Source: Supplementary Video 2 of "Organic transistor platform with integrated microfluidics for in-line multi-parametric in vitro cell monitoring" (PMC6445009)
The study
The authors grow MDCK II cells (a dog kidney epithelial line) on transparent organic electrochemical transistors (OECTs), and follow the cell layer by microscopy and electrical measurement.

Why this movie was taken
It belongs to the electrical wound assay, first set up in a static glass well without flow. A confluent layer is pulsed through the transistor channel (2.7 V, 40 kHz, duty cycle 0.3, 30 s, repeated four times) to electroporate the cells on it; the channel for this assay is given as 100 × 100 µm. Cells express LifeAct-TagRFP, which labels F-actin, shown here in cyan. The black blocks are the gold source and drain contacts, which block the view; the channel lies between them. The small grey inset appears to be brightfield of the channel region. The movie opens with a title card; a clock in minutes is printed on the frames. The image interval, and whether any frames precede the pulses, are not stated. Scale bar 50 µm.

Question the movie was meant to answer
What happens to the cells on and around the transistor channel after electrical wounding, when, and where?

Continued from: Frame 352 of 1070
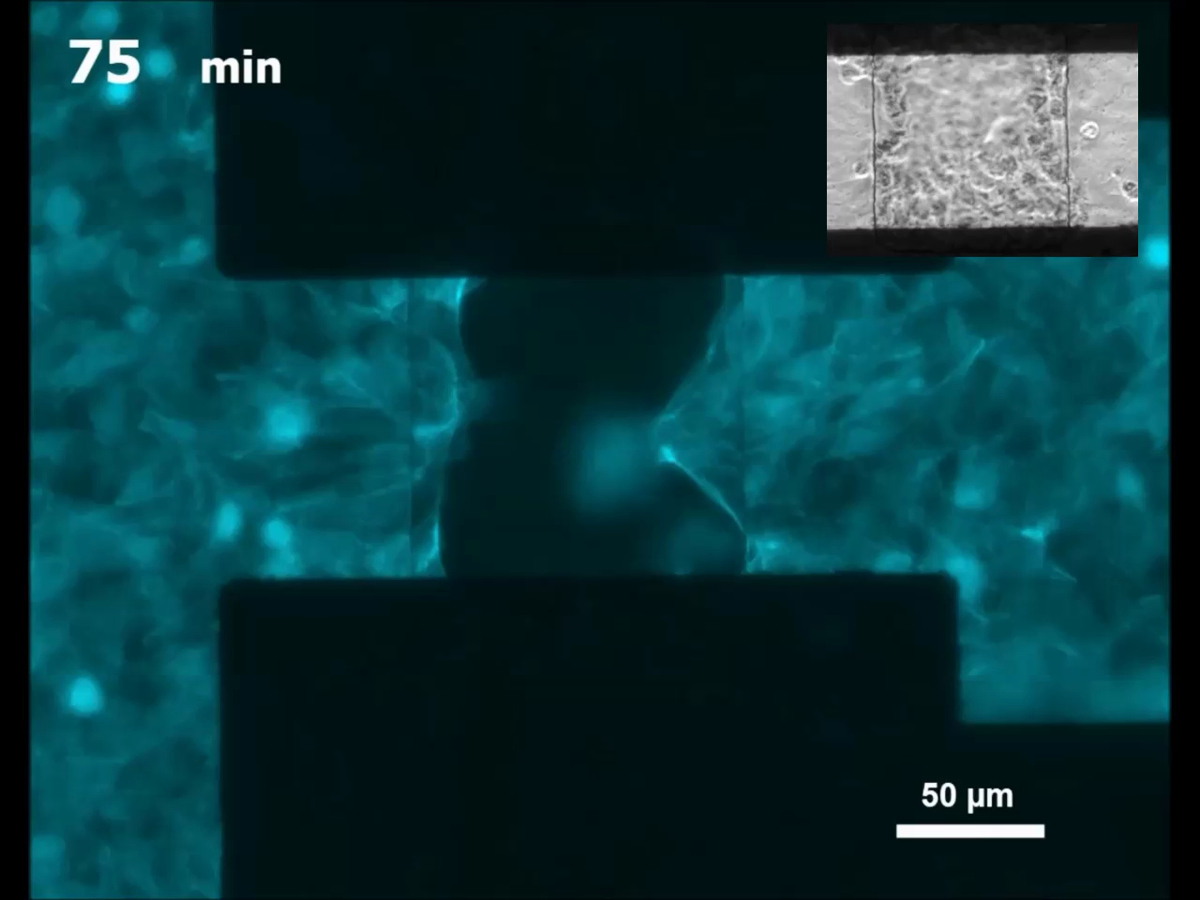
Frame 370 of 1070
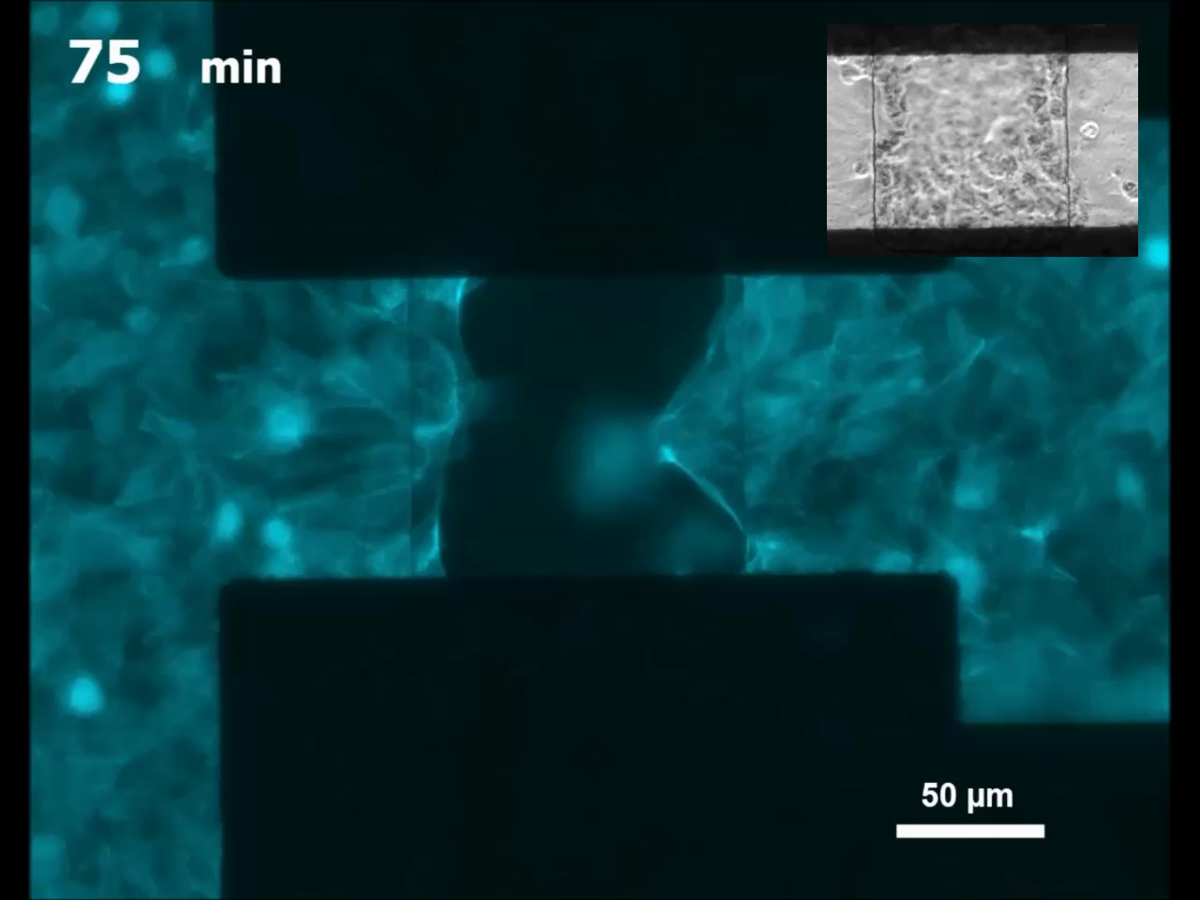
The MDCK II sheet does not visibly change here: the clock stays at 75 min, and the wedge, its taut F-actin-rich flank, the opposite margin and the blurred body all hold position. This is probably one held image, so it does not show that the wedge tip has stalled.

The held view shows the two flanks closing differently. One relies on a single leader, while cells on the opposite flank lie roughly 10-18 µm past the film border along its whole exposed length. That margin forms shallow, inward-curving arcs edged in places by F-actin, as expected of tense actomyosin held between anchor points. A faint LifeAct haze ahead of its middle, reaching about 30 µm past the border, could be a thin lamellipodium or out-of-focus material.

In brightfield, dark granular clumps now form a band inside each film border, where living cells have entered. At 0 min the texture was even across the channel, so these bands have built up as the cells advanced. The cells are probably crawling beneath or among the remains and gathering them; the dark grains could also belong partly to the advanced cells. The upper part of the channel ahead of them already looks smoother.

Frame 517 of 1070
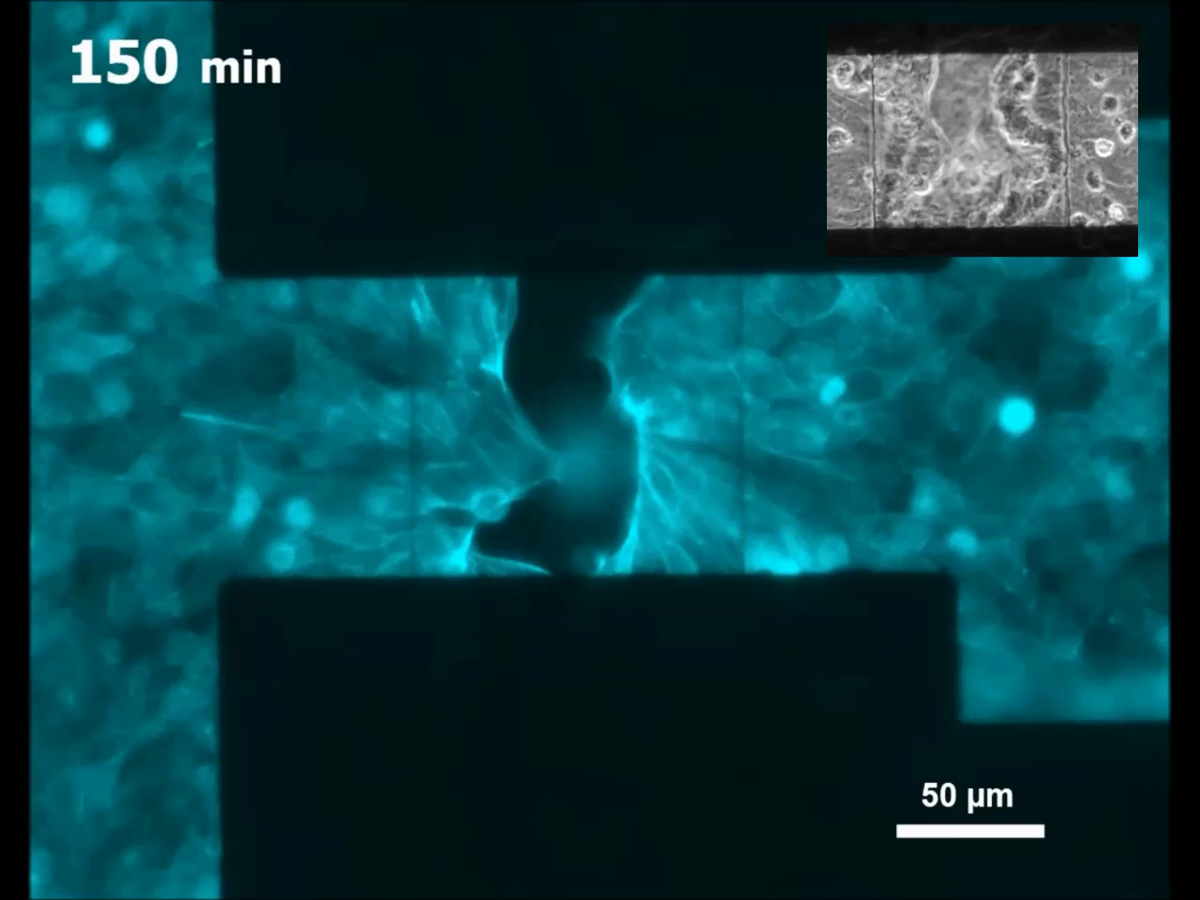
The MDCK II sheet has moved from leader-led to whole-front closure, cutting the gap from about 70-100 µm to about 30-55 µm by 150 min. The wedge tip barely moved until 120 min while its flanks caught up, the upper by about 20 µm and the lower by about 25 µm; then the whole front advanced together. The lower flank swept in by nearly 40 µm from 90 min. In gaps of designed shape, protruding tips likewise wait until neighbouring inward-curving edges, where cable tension pulls forward, draw level (PMC4510701). Long F-actin strands now fan out behind the front, probably stress fibres in stretched cells. The taut strand thus did not fix the edge, and may have helped to draw it in.

On the opposite flank, the haze has filled in as a lobe: the solid margin has advanced about 30 µm, and its tip about 20 µm, supporting a lamellipodium. It now reaches the blurred body, which has shifted about 8-10 µm toward it since 120 min and is possibly being pulled. From 120 min, an F-actin-edged margin also rises along the lower contact, so cells over the gold probably contribute.

In brightfield, ridges match the margins, dark clumps lie over the advanced cells and the upper gap looks smoother. The cells are probably crawling beneath the remains, which are loosening.

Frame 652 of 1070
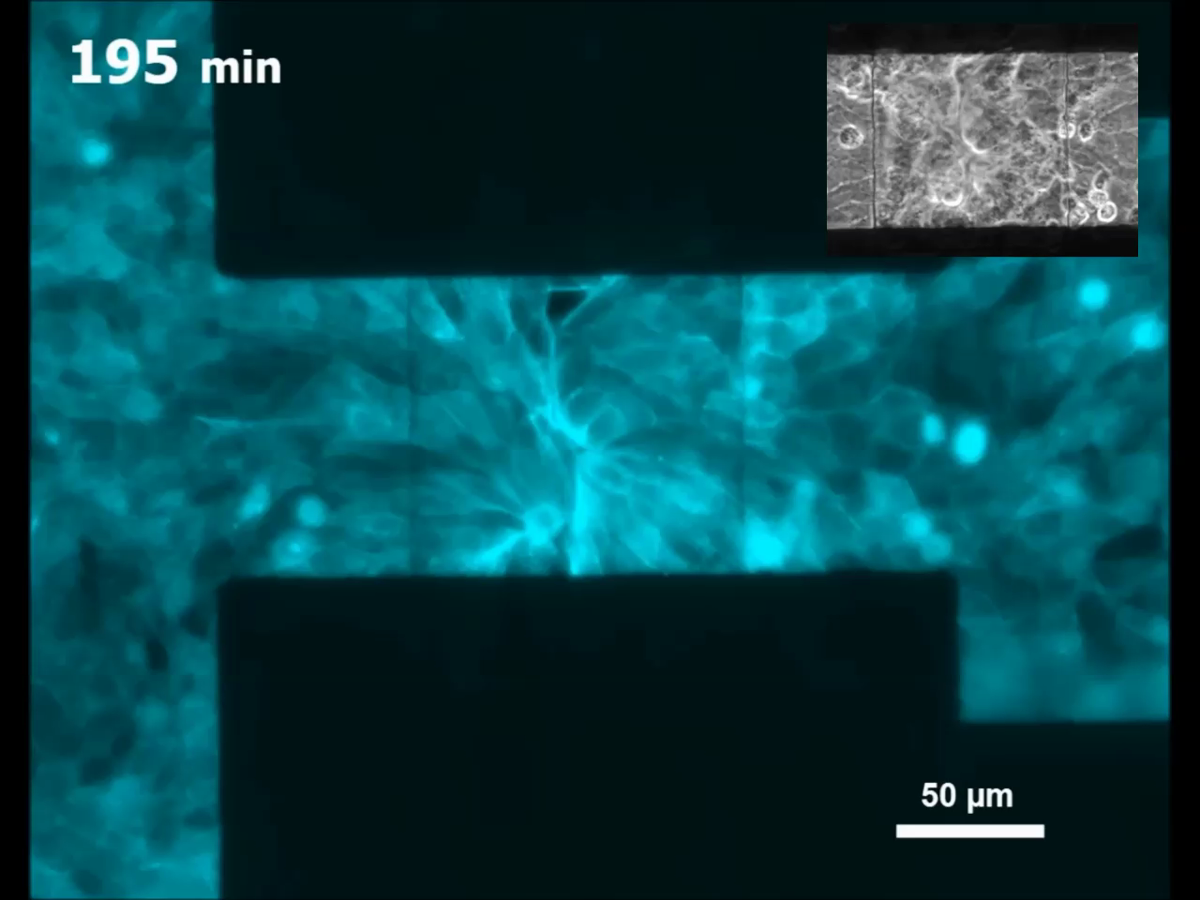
The MDCK II fronts have met and joined across most of the exposed channel by 195 min. Contact came first in the middle, where the lobes converged on the blurred body. The lower pocket had almost closed by 180 min, and the upper slot, by then about 12 µm wide, closed upward from the meeting point within the next 15 min, like a zipper. New E-cadherin contacts probably spread this way, each bringing the next cells within reach.

A bright F-actin seam now marks the join, with strands converging on a few foci, as expected if actomyosin pulls across new junctions, although thicker or overlapping cells would also look bright. The last hole, about 12-14 µm across, has straight, F-actin-lined edges, so cable tension may now help close it.

The blurred body is no longer distinct and did not block closure; it may have detached or been absorbed. Granular texture persists in brightfield, consistent with remains lying over the new sheet. Coverage alone does not show that the tight-junction barrier has recovered.

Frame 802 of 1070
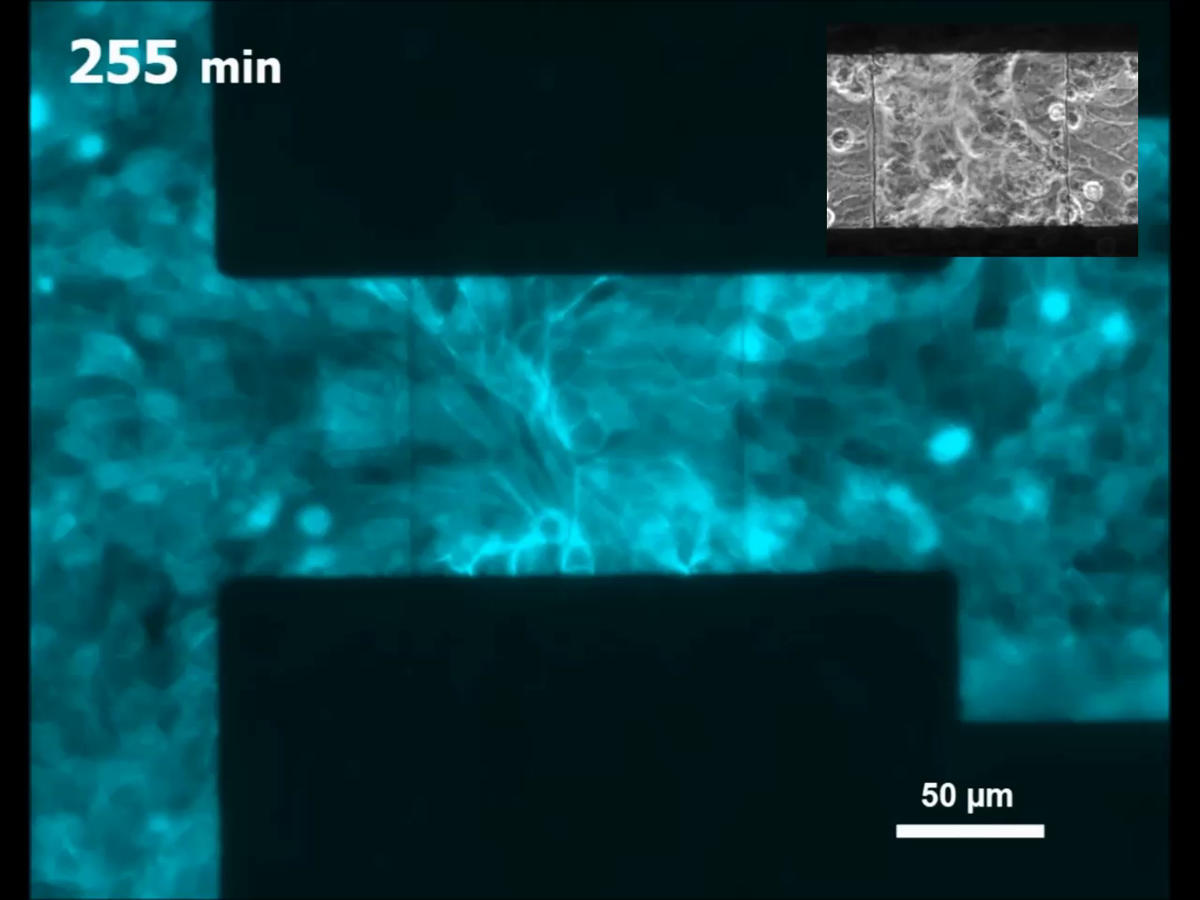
The MDCK II sheet has finished covering the exposed channel and is now remodelling the join. The last hole was gone by 210 min, so it closed within 15 min, as expected for a small, tense hole, though crawling could have helped.

The lower half of the seam then lost its thick F-actin band from 225 min and became a thin line resembling an ordinary cell-cell junction, so cells there have probably matured their contacts and relaxed tension or overlap. The upper half keeps long oblique F-actin strands, suggesting cells still stretched and pulling.

Beside the lower contact, small ring-like cell outlines have sharpened, probably rebuilt junctional belts in crowded cells. A tiny dark notch there at 225-240 min was replaced by a V-shaped F-actin focus by 255 min, probably a small break that sealed by contraction.

Granular material still covers the channel in brightfield, so repair has not required its removal.

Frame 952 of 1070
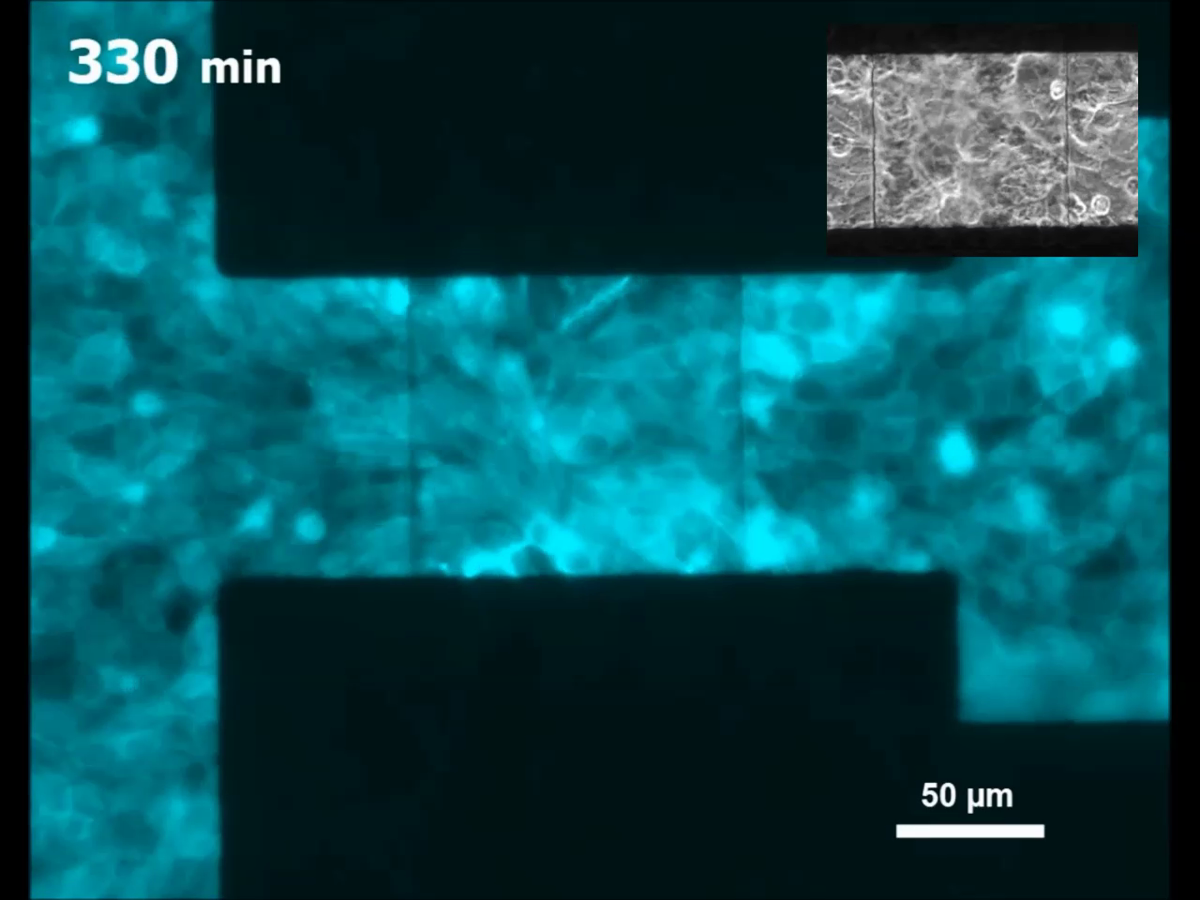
The MDCK II sheet is relaxing much of the tension left by closure. The long oblique F-actin strands across the upper join fade progressively from 270 to 300 min and are largely gone by 330 min, while cell outlines outside the channel stay resolved. A focus shift may contribute, but the cells have probably dismantled stretched actomyosin bundles as neighbours shared the load. Remodelling is uneven: one straight F-actin strand near the upper contact, lying where the last hole closed, does not fade but lengthens from about 23 to 28 µm. The dim slit beside it keeps more than half of the surrounding signal, far more than the open wound did, so it is probably a stretched or low-expressing cell rather than a gap.

Beside the lower contact, the ring-like outlines merge into a broad, blurred bright patch, probably crowded, taller or overlapping cells. The V-shaped focus bordered a dim, cell-sized area at 285 min before fading, so the earlier reading of a sealed break is uncertain.

Outside the wound, one bright oval cell turns in place for 75 min without dividing, which suits a tethered shed cell. Brightfield looks somewhat finer-grained, but still does not match the smooth sheet, so remains probably persist above the cells.

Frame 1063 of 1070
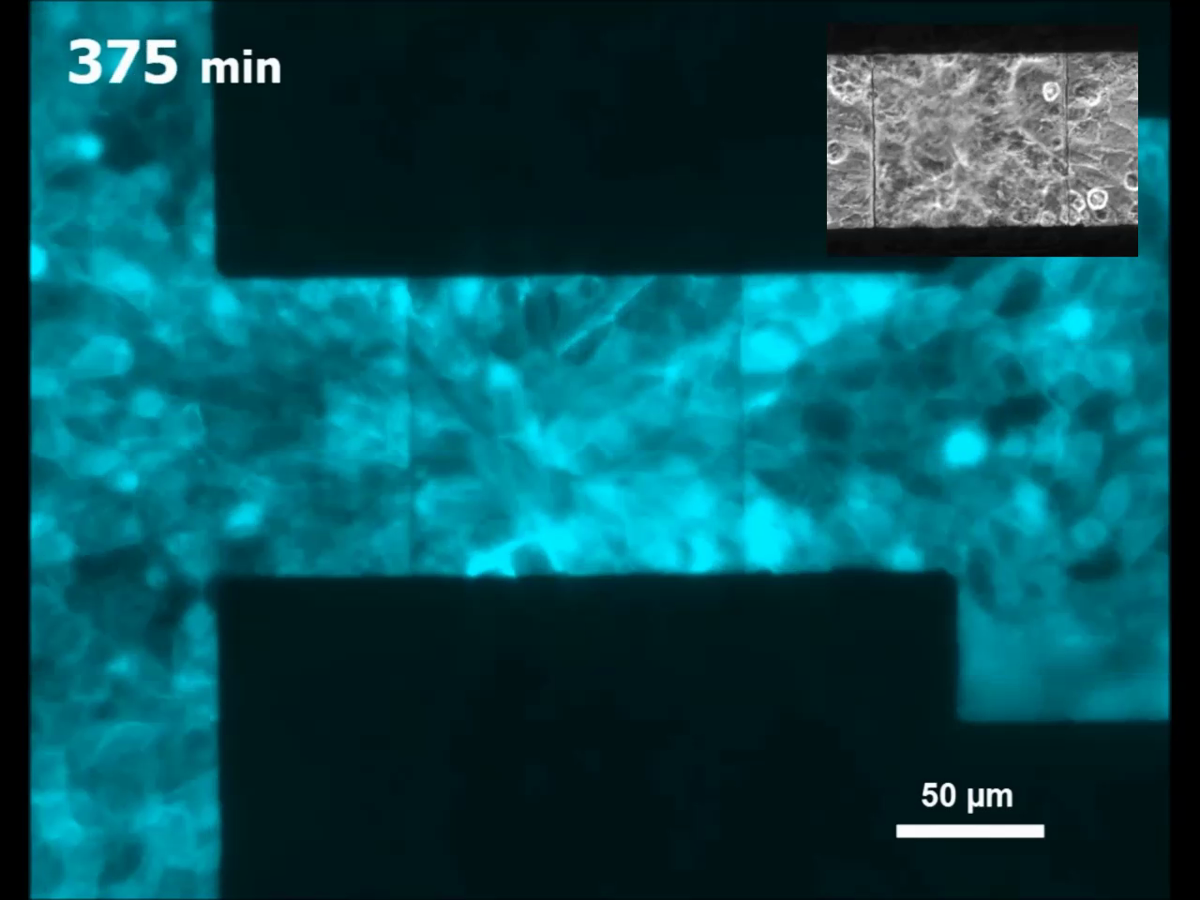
The MDCK II sheet keeps the exposed channel covered through 375 min, while the tissue around it goes on rearranging. About 35 µm outside one film border, beside a patch crossed by fine F-actin fibres running toward the channel, a dim area deepens to about 30 µm across at 345 min and is fainter again by 375 min. It was as dim at 255-285 min, so it fluctuates rather than opening steadily. On the opposite flank, a dim spot beside the tethered cell does grow, from about 9 to 18 µm across. Both areas keep more than half of the surrounding signal, so thin, stretched cells are likelier than open breaks. Low expression, cell loss or a focus change could contribute, and the brightfield view does not reach either area.

Broad oblique F-actin bands are faintly visible again across the upper join, so the earlier fading was probably partly focus and tension has not fully relaxed. The straight strand where the last hole closed also persists. Beside the lower contact, the bright patch and small dim area persist.

The tethered oval cell becomes round without dividing, while another round cell disappears, consistent with shedding. Granular remains persist, and barrier recovery remains untested by these images.

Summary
MDCK II cells form a sheet joined by junctions and actomyosin; at a free edge, neighbours can crawl in or contract a cable. At 0 min the channel (about 110 µm between film borders) already lacks LifeAct-outlined cells and holds granular material, probably remains of permeabilised cells, while the surrounding sheet is continuous. By 15 min one flank has pushed a bowed front about 10 µm in, and by 30 min both advance. From 45 to 75 min, closure is uneven: one wedge leads beside a taut, F-actin-rich strand, and the opposite margin forms shallow arcs. The wedge tip then waits until about 120 min while its flanks catch up, and the front advances as a whole; the lagging flank sweeps in by nearly 40 µm between 90 and 150 min. The fronts meet mid-channel, join mostly by 195 min, and the last hole is gone by 210 min. The seam then remodels: its lower half thins, oblique F-actin bands above fade and partly return, and a straight strand persists where the last hole closed. Coverage persists through 375 min. Crawling with local cable tension fits best; neither Rac nor myosin activity was measured.

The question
Partly answered. Where: visible LifeAct loss is confined to the channel, between straight film edges, and the adjoining sheet stays continuous (frames 154, 190). The film outline continues about 20 µm over each gold contact, where damage and repair are hidden, although some cells emerge from the lower contact during closure (517). When: neighbours respond within 15 min (190), advance unevenly (226 to 370), narrow the gap by 150 min (517), join by 195 min (652) and cover the channel by 210 min (802), lasting to 375 min (1063). In the authors' companion recording under microfluidics, outlines are likewise missing from the channel at 0 min and the gap closes between 135 and 165 min. What happens to the wounded cells is unclear: no pre-pulse image or viability marker shows when they were permeabilised, whether they died or whether any recovered. In electrically wounded endothelial cells, actin filaments were lost and the cells left on the electrode were non-viable (PMC6315451), which makes death likely here. F-actin coverage does not prove barrier recovery.

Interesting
First, cells closed the gap although granular material persisted in brightfield, and dark bands of it built up over the advancing cells. They may crawl beneath the remains and gather them; I am moderately confident. Debris left on an electrode was proposed to impede repopulation in endothelial cells (PMC6315451), so the contrast is notable. Confocal z-stacks with a death dye and a differently labelled surrounding population would show the layering and who repopulates the channel.

Second, the wedge tip halted from 75 to 120 min while its flanks drew level, and only then did the whole front advance. Edge curvature could explain this: protruding tips in MDCK gaps wait for inward-curving neighbours pulled by the cable (PMC4510701). The blurred body as anchor or obstacle remains an alternative; confidence is moderate for curvature and low for the body. Laser-cutting the strand or removing the body, with myosin and Rac reporters, would test this.

Third, after closure, F-actin stayed uneven: bright, crowded patches persisted near the lower contact, one dim area outside the channel came and went, and another grew to about 18 µm by 375 min. Migration may have thinned the donor tissue, but focus, expression or cell loss could explain it; confidence is low. The LifeAct signal outside the channel also nearly doubled over the movie, so brightness alone should not be read as actin assembly. Unwounded controls, a membrane marker with height imaging, and ZO-1 staining with resistance recordings would distinguish these.

